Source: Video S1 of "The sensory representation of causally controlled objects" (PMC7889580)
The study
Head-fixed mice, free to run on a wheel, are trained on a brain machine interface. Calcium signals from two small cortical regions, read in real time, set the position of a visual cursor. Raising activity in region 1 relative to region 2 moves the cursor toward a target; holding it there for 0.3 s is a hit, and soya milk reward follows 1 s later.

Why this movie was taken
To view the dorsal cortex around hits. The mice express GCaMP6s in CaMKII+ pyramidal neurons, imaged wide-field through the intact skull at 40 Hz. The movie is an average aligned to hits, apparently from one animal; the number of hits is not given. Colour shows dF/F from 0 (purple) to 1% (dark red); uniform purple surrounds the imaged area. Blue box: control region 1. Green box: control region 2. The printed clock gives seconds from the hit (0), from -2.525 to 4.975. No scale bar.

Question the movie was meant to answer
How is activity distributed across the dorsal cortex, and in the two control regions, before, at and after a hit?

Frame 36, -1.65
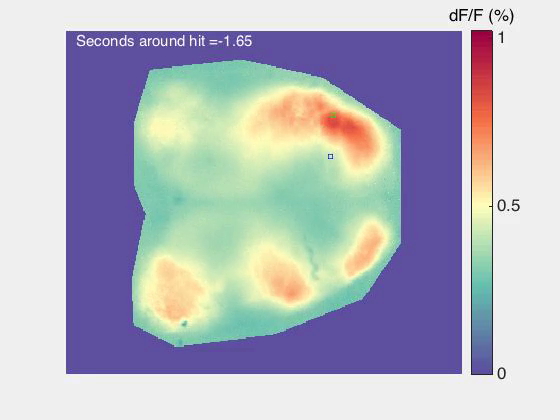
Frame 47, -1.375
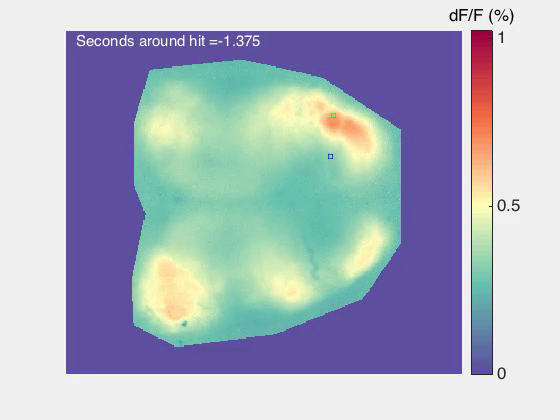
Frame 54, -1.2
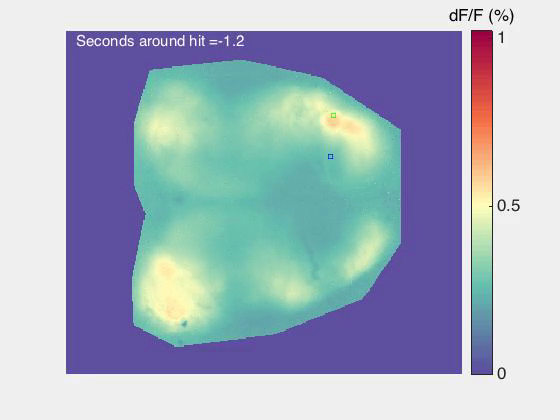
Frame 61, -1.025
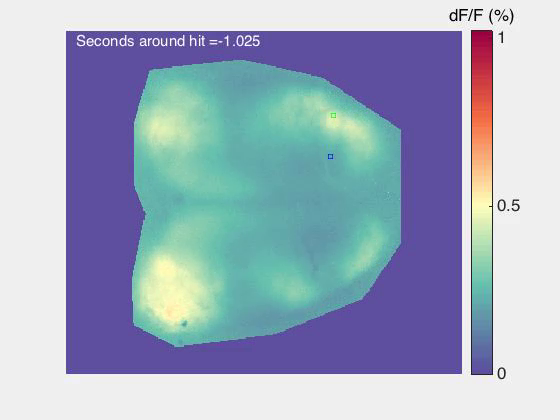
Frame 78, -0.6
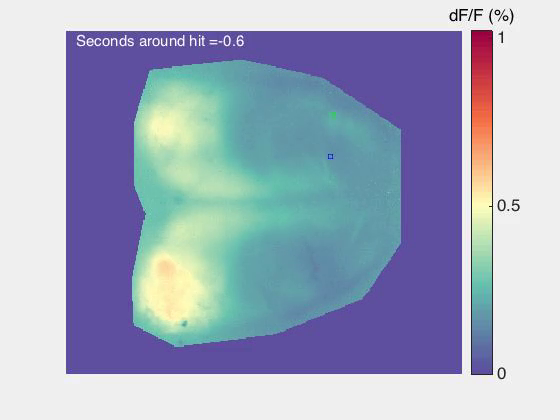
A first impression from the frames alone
Hits are preceded by a motor shutdown, suggesting a 'go quiet' strategy. Seen: sensorimotor and lateral frontal cortex start high and fall smoothly in both hemispheres, and region 2 drops from about 0.8 to 0.14% before the hit. Region 1 also falls, then gains only in the last 0.25 s. Until roughly -1.0 s the two regions fall by similar fractions, so most of the balance shift comes from losing region 2. Inference: the mouse may solve the interface by stopping a movement or lowering a shared drive, which removes more absolute signal from region 2, followed by a short medial recruitment. The companion recording's running pause fits, after realignment. Selecting on hits guarantees a difference near 0 but does not dictate a bilateral motor fall beginning 2 s earlier.

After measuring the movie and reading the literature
Motor cortex quiets before brain-interface hits
In two recordings with similar control spots, probably of one mouse, rewarded hits follow a two-second fall of movement-related activity on both sides of the cortex; whether the mouse does this on purpose, or stops a movement to do it, is not proven.

First, what cannot be said. No file offers body video or swapped regions, and one test went against a special hit strategy: balance rises of similar size that are not hits (37 early, 99 middle, 78 late) show much the same fall of region 2 and the same stillness. Selecting moments of high balance therefore explains a good part of the pattern, contrary to the first reader.

The fall itself is real. In Video S1 sensorimotor and lateral frontal cortex of both hemispheres lose about four fifths of their signal between -2.3 and -0.4 s. Region 2 goes from 0.83 to 0.12%, region 1 from 0.55 to 0.16%, in similar proportion until -1 s. The balance rises from -0.28 to +0.09 by -0.25 s while both regions have lost signal; region 1 then doubles before the hit. Visual and retrosplenial cortex rise meanwhile, so only the motor areas go quiet.

Video S3, probably the same mouse with slightly different regions, repeats it: region 2 falls from 0.91 to 0.33 on average, and by more than 0.1% in 83 of 104 measurable hits; maps fall on both sides. Hits late in a trial show it too, so it is not trial-start carry-over. The late gain of region 1 is not clear there. Video S2, with other regions, shows no comparable collapse, although its sensorimotor signal halves.

Whether the mouse stops moving is inferred. The wheel trace seems to trail fluorescence by about 2 s: bouts before any hit correlate best at +2.3 s, and first licks appear 3.6 s after hits although reward comes at 1 s. Corrected, wheel movement falls from 59% to 28% of samples at 108 hits. Uncorrected, it rises toward the hit, and the later pause agrees with the paper's running plot. In 65 hits with much prior movement region 2 falls from 1.05 to 0.28; in 8 without it barely falls. Those 8 also show that stopping is not required.

Some learning is possible: the drop grows with hit order (rho 0.25, p=0.009) while matched non-hit falls do not grow, but this was not tested directly.

The paper names depressing region 2 while activating region 1, yet its examples show no 2 s joint fall and its mean running is flat before hits. A later mouse study also finds animals that reduce the second region. What remains new is narrow: a bilateral motor fall before hits in this layout, graded with prior movement. Correctly aligned body video and swapped regions would decide it.

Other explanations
1. Selection of balance peaks in a spontaneous signal shared unequally, with no strategy (about 50%; can be true together with the best explanation). For: 214 matched non-hit rises behave alike, including early ones; balance vs R2 r -0.38 early, -0.66 later. Against: starting R2 and drop grow with hit order, not in non-hits.

2. Carry-over from trial start or previous reward (about 10%). For: map similarity r 0.92; licking is present about 2-3 s before some hits in the raw trace. Against: 44 hits more than 8 s into the trial fall 0.94 to 0.41, 31 hits under 3.5 s fall 0.97 to 0.31; 132 trial starts show no fall.

3. Movement-free suppression of R2 (about 15%). For: Figs S1D and S5I; if the 2 s lag is wrong, no pause precedes hits. Against: bilateral; small in the 8 hits without movement.

4. Haemodynamic or baseline artefact (about 5%). For: no correction was made. Against: areal pattern, opposite change in V1, present in single-hit traces.

5. Display artefact (<2%): no saturation before the hit, no repeated frames.
(Rivals 1 and the best explanation overlap, so figures do not sum to 100%.)

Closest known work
Nearest: PMC7889580 (source, opened). Same: depressing R2 while activating R1 is named as a strategy. Differs: no bilateral joint fall and no link to stopping movement; it argues against gross movement.

PMC13609482 (Gupta & Murphy, opened). Same: mouse mesoscale neurofeedback with ROI1-ROI2; some mice raised ROI1, others reduced ROI2. Differs: the passages read do not tie this to a bilateral signal or to stopping; I did not view its figures.

PMC10120783 (opened). Wide-field imaging of walking: anterior M2 rises further at spontaneous stopping and stays raised. Fits a medial rise; but walking-level activity is maintained at stopping, which goes against a large lateral fall.

PMC4436824 (not opened, abstract): monkey interface signals change after the hand stops moving.

Left as new: the bilateral motor fall before hits in this configuration, and its graded relation to prior wheel movement.

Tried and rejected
- Stitching Video S3 with an integer 15 px scroll lost the hit lines (2 hits); refitting to 14.8 px recovered 108 hits, 132 starts, 26 misses.
- Trial-start carry-over: rejected by splitting hits by latency.
- Wheel trace at face value shows movement rising to the hit; set aside because bouts and licks are both late. This is inference and the pause depends on it.
- The reader's claim that selection cannot give an early bilateral fall: not upheld for R2, since matched non-hit rises show it; bilaterality of those events was not mapped.
- Late R1 gain as a general feature of single hits: not clear in Video S3.
- Generality: absent in Video S2. Region swap cannot be tested with these files.

